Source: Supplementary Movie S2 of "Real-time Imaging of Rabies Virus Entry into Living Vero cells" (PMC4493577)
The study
The authors use single-particle fluorescence imaging to follow a live attenuated rabies vaccine strain, SRV9, during the early stages of infection of living Vero cells (a monkey kidney cell line).

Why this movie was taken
It belongs to the part of the study that looks at virus particles and filopodia, the thin actin-rich protrusions of the cell surface. The virus is labelled on its surface glycoprotein with the dye Cy5 (red). The Vero cell membranes, including the filopodia, are stained with the lipophilic dye DiO (green), which also stains vesicles inside the cell nonspecifically; overlap of red and green looks yellow. Virus was added to the cells and imaging by confocal microscopy began immediately; no drug treatment is mentioned for this movie. It is a single two-colour panel showing part of a cell, 13 frames, 13.4 s per frame (under 3 min in all). No clock or scale bar is visible in the frames supplied.

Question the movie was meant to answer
How do individual virus particles and the filopodia behave over time, and does the position of either change relative to the cell body?

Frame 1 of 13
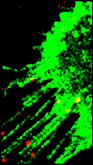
This Vero cell is meeting rabies virus at a margin drawn out into many thin, roughly parallel filopodia, which greatly extend the surface a particle can hit. Filopodia are generally bundles of actin filaments that grow at the tip, while actin flows back toward the cell body, helped by myosin. In other virus-cell systems, bound particles ride this flow ("surfing") or are pulled in as the whole protrusion retracts. The rabies glycoprotein, which carries the Cy5 here, binds the cell surface; uptake is then typically by clathrin-mediated endocytosis, with fusion in acidic endosomes. The movie tests whether particles move along filopodia, filopodia carry them, or both stay put.

At the start, Cy5 particles occupy several stages of possible contact. Some lie on or beside outer filopodial shafts, one sits near the base of a protrusion, and a few appear unattached. Three bright spots overlap DiO-stained membrane of the cell body, so some virus has probably already arrived there. Overlap alone cannot show entry, because DiO marks both plasma membrane and internal vesicles. The larger spots may be clusters of virions. Some of these processes could also be retraction fibres; a single frame shows no direction of movement.

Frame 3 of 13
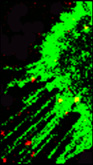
Over about 27 s, most of the larger Cy5-labelled particles keep their places on or beside the filopodia, including the one on the upper protrusion. The filopodia also hold their overall layout, with no clear collective retraction. This fits virus held at fairly stable sites, with no sign yet of surfing. In protrusions of HeLa cells, actin flows back at about 2.5 µm per minute (PMC2518865), or about 1 µm in this time. The scale here is unknown, but virus riding such flow would probably have moved by more than its own width.

One bright particle appears against a mid-length filopodium and is gone by the next frame, 13 s later. It probably made a brief, weak contact and then diffused away, though leaving the focal plane would look the same. At the cell body, the smallest virus spot lies about two of its widths farther out after 13 s, at the base of a protrusion, then part of the way back and overlapping DiO less. This may be one particle wandering at the surface or two different ones. A neighbour shifts inward by less than half its width and the largest spot barely moves. None of this demonstrates uptake.

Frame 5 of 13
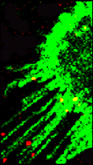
The cell still holds its larger virus particles in place: over another 27 s the outer Cy5 spots stay at the same positions along the filopodia, and the shafts neither shorten nor sweep inward together. The smaller, fainter particles are in different places from one frame to the next, as expected for virus that is diffusing freely or only briefly touching the cell. The contrast suggests the larger spots are tethered, probably through several glycoprotein-receptor contacts.

Closer in, the particle at a protrusion base creeps toward the cell body by roughly its own width and now overlaps DiO-stained membrane almost completely, as does one on the upper protrusion. Closer apposition to membrane, perhaps helped by local actin flow, could explain this, but so could a small focus shift or fluctuating DiO signal. The two bright spots in the cell body merely jostle. None of this shows internalisation, or yet surfing along a shaft.

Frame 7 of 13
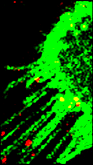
The cell now appears to be drawing two bound virus particles inward. On the upper side, a thick, blunt protrusion pulls its end back toward the cell body, and the Cy5 particle farther along it shifts the same way in both steps, by roughly its own width in all. Retraction of the protrusion, probably through actin flow and myosin pull, could carry the particle, though it may also slide along the membrane. The particle at a protrusion base continues its earlier creep, passing into DiO-stained membrane of the cell body; this persistence makes a simple focus shift less likely.

The outer large particles barely move and the thin filopodia beside them keep their layout, so this is local traction, not stage drift or collective retraction. The large cell-body spots still only jostle. Extra spots along the upper margin could be arrivals, but signal there dims and returns between frames, and overlap still cannot establish uptake.

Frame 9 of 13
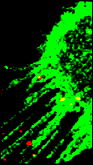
The cell keeps moving one bound particle inward, and the base of the protrusion recedes with it. The Cy5 particle on the thick upper protrusion steps toward the cell body in both intervals, by more than half its width in all, while the edge of the broad membrane it sits on draws back by a similar amount. The protrusion's blunt end does not shorten further; it reaches out slightly and swings aside. Withdrawal of the membrane close to the virus could therefore carry it, and sliding on retrograde actin flow remains possible. The large outer particles hardly move, so traction is local.

The small particle that began at a protrusion base also goes on inward, by about its own width, within the DiO-stained cell body. Farther out, a bright particle appears beside a mid-length filopodium where none was seen 13 s earlier: either new binding or arrival from another focal plane.

Deeper in the cell, near its upper part, a Cy5 spot associated with a rounded DiO-stained body appears to shift inward in both steps. Virus in an endocytic vesicle would fit, but signal there has blinked out and returned before, so it need not be one object.

The extra spots along the upper margin have largely vanished, arguing against stable arrivals.

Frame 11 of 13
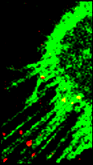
The cell goes on drawing the Cy5 particle on the upper protrusion inward: it steps toward the cell body in both intervals, by more than half its width in all, and now sits at the protrusion's root. The broad membrane around it draws back at least as far, while what remains beyond becomes a thin strand that meets the neighbouring protrusion. This fits virus carried by membrane that retracts around it and leaves a fibre behind; coupling to retrograde actin flow would look similar and is not excluded. The virus only partly overlaps DiO, so entry is not shown.

The three virus spots near the filopodial roots each edge inward as well, by a quarter to a third of a width, more than the stationary outer particles wander. The pull therefore seems to reach beyond one protrusion, though weakly. The large outer particles remain almost fixed beside filopodia that keep their layout, so binding alone does not ensure transport. The particle that appeared beside a mid-length filopodium holds its place, as stable capture would.

Inward vesicle transport deeper in the cell becomes less likely: that spot moves back outward to the edge of its DiO-stained body, then both disappear from view, probably by leaving the focal plane. Faint spots appearing around the margin are not yet stable arrivals.

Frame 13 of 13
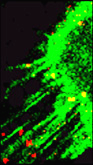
The cell ends the movie with virus much farther inward, almost all of the change falling in the last step. The Cy5 particle at the upper protrusion's root moves about a third of its width at first, then is found more than two widths deeper, overlapping DiO fully. The spots near the filopodial roots, which had been edging inward, now lie up to about one width farther in; two of them may have merged. The strand beyond the upper root is gone, the membrane around it has drawn back, and a lower protrusion tip has withdrawn. Retraction of the cell margin, carrying bound or internalised virus, fits this group behaviour at least as well as individual surfing; actomyosin contraction is a probable but unlabelled cause. The speed is doubtful: the DiO pattern changes as much in this one step as over nearly all the movie before it, so a longer gap between frames, or a focus change, could make steady movement look like a jump.

The outer large particles hold their places, which rules out drift of the whole field, and the one captured beside a mid-length filopodium is still there. Many small Cy5 spots now dot the margin and filopodia, and a larger one lies on the uppermost filopodium, but the background is raised too, so mass arrival is uncertain.

Overall, some virus moves toward the cell body while most outer particles stay put. Uptake remains unproven.

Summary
Filopodia enlarge the surface on which the Vero cell can meet virus. In other systems, retrograde actin flow (PMC2518865) or retraction then brings bound particles inward, before endocytosis. From 0 to 54 s (frames 1-5), the larger Cy5 particles stayed near their starting places, while fainter ones came and went, probably diffusing or touching briefly. From 54 to 80 s (frames 5-7) the blunt end of the upper protrusion drew back and its particle moved inward. The particle kept moving to 134 s (frame 11), reaching the protrusion's root, while the broad membrane around it receded by a similar distance and a thin strand remained beyond. A small particle first seen near a protrusion base crept into the cell body over the same period, and the spots near the filopodial roots ended farther in. By 161 s (frame 13), mostly in the last step, the upper particle and root spots lay still deeper and a lower protrusion tip had withdrawn. The outer particles barely moved. Membrane retraction is what the DiO shows; actin flow and contraction are probable causes, but neither was labelled. Entry was not shown.

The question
The movie answers it for one protrusion. Virus position relative to the cell body changes: the upper particle passes from protrusion to root to DiO-stained cell body. Its protrusion changes too, because up to frame 12 the membrane edge recedes with the virus at a roughly constant separation. This fits retraction carrying the particle. In the paper's companion surfing movie, by contrast, a particle travels along a filopodium whose outer end stays in place. Retraction is local: most other filopodia keep their layout, and the four large outer particles shift by about a third of a width or less overall. Some sliding along the membrane cannot be excluded, especially in the last step, where the particle moves deeper than the edge recedes. DiO overlap cannot establish uptake, and one clear case is too few to generalise.

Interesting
First, inward movement is confined to particles near the cell body. Traction may be stronger there, or the outer particles, which overlap DiO little, may be stuck to the glass; "tethered to filopodia" was too firm. Confidence is high in the pattern, low in the cause. Labelling actin, inhibiting actin or myosin II, and imaging virus on cell-free glass would test this.

Second, a bright particle absent in frame 8 appears beside a mid-length filopodium in frame 9 and keeps its place in every frame to the end, about 54 s. This could be stable capture during filming, with moderate confidence; arrival from another focal plane is possible. Faster volumetric imaging, with receptor-blocking or glycoprotein-neutralising antibody, would test it.

Third, several root spots and the upper particle lie farther inward together at the end, and two spots may merge. A contractile pulse is possible, but confidence is low: the DiO pattern changes as much in that single step as in nearly all the movie before it, so a longer frame gap or a focus change is a serious alternative. The many small spots are doubtful too, since similar flares faded within a frame or two earlier. Raw timestamps, a myosin reporter and a pH-sensitive virus label would separate contraction from endosomal transport.

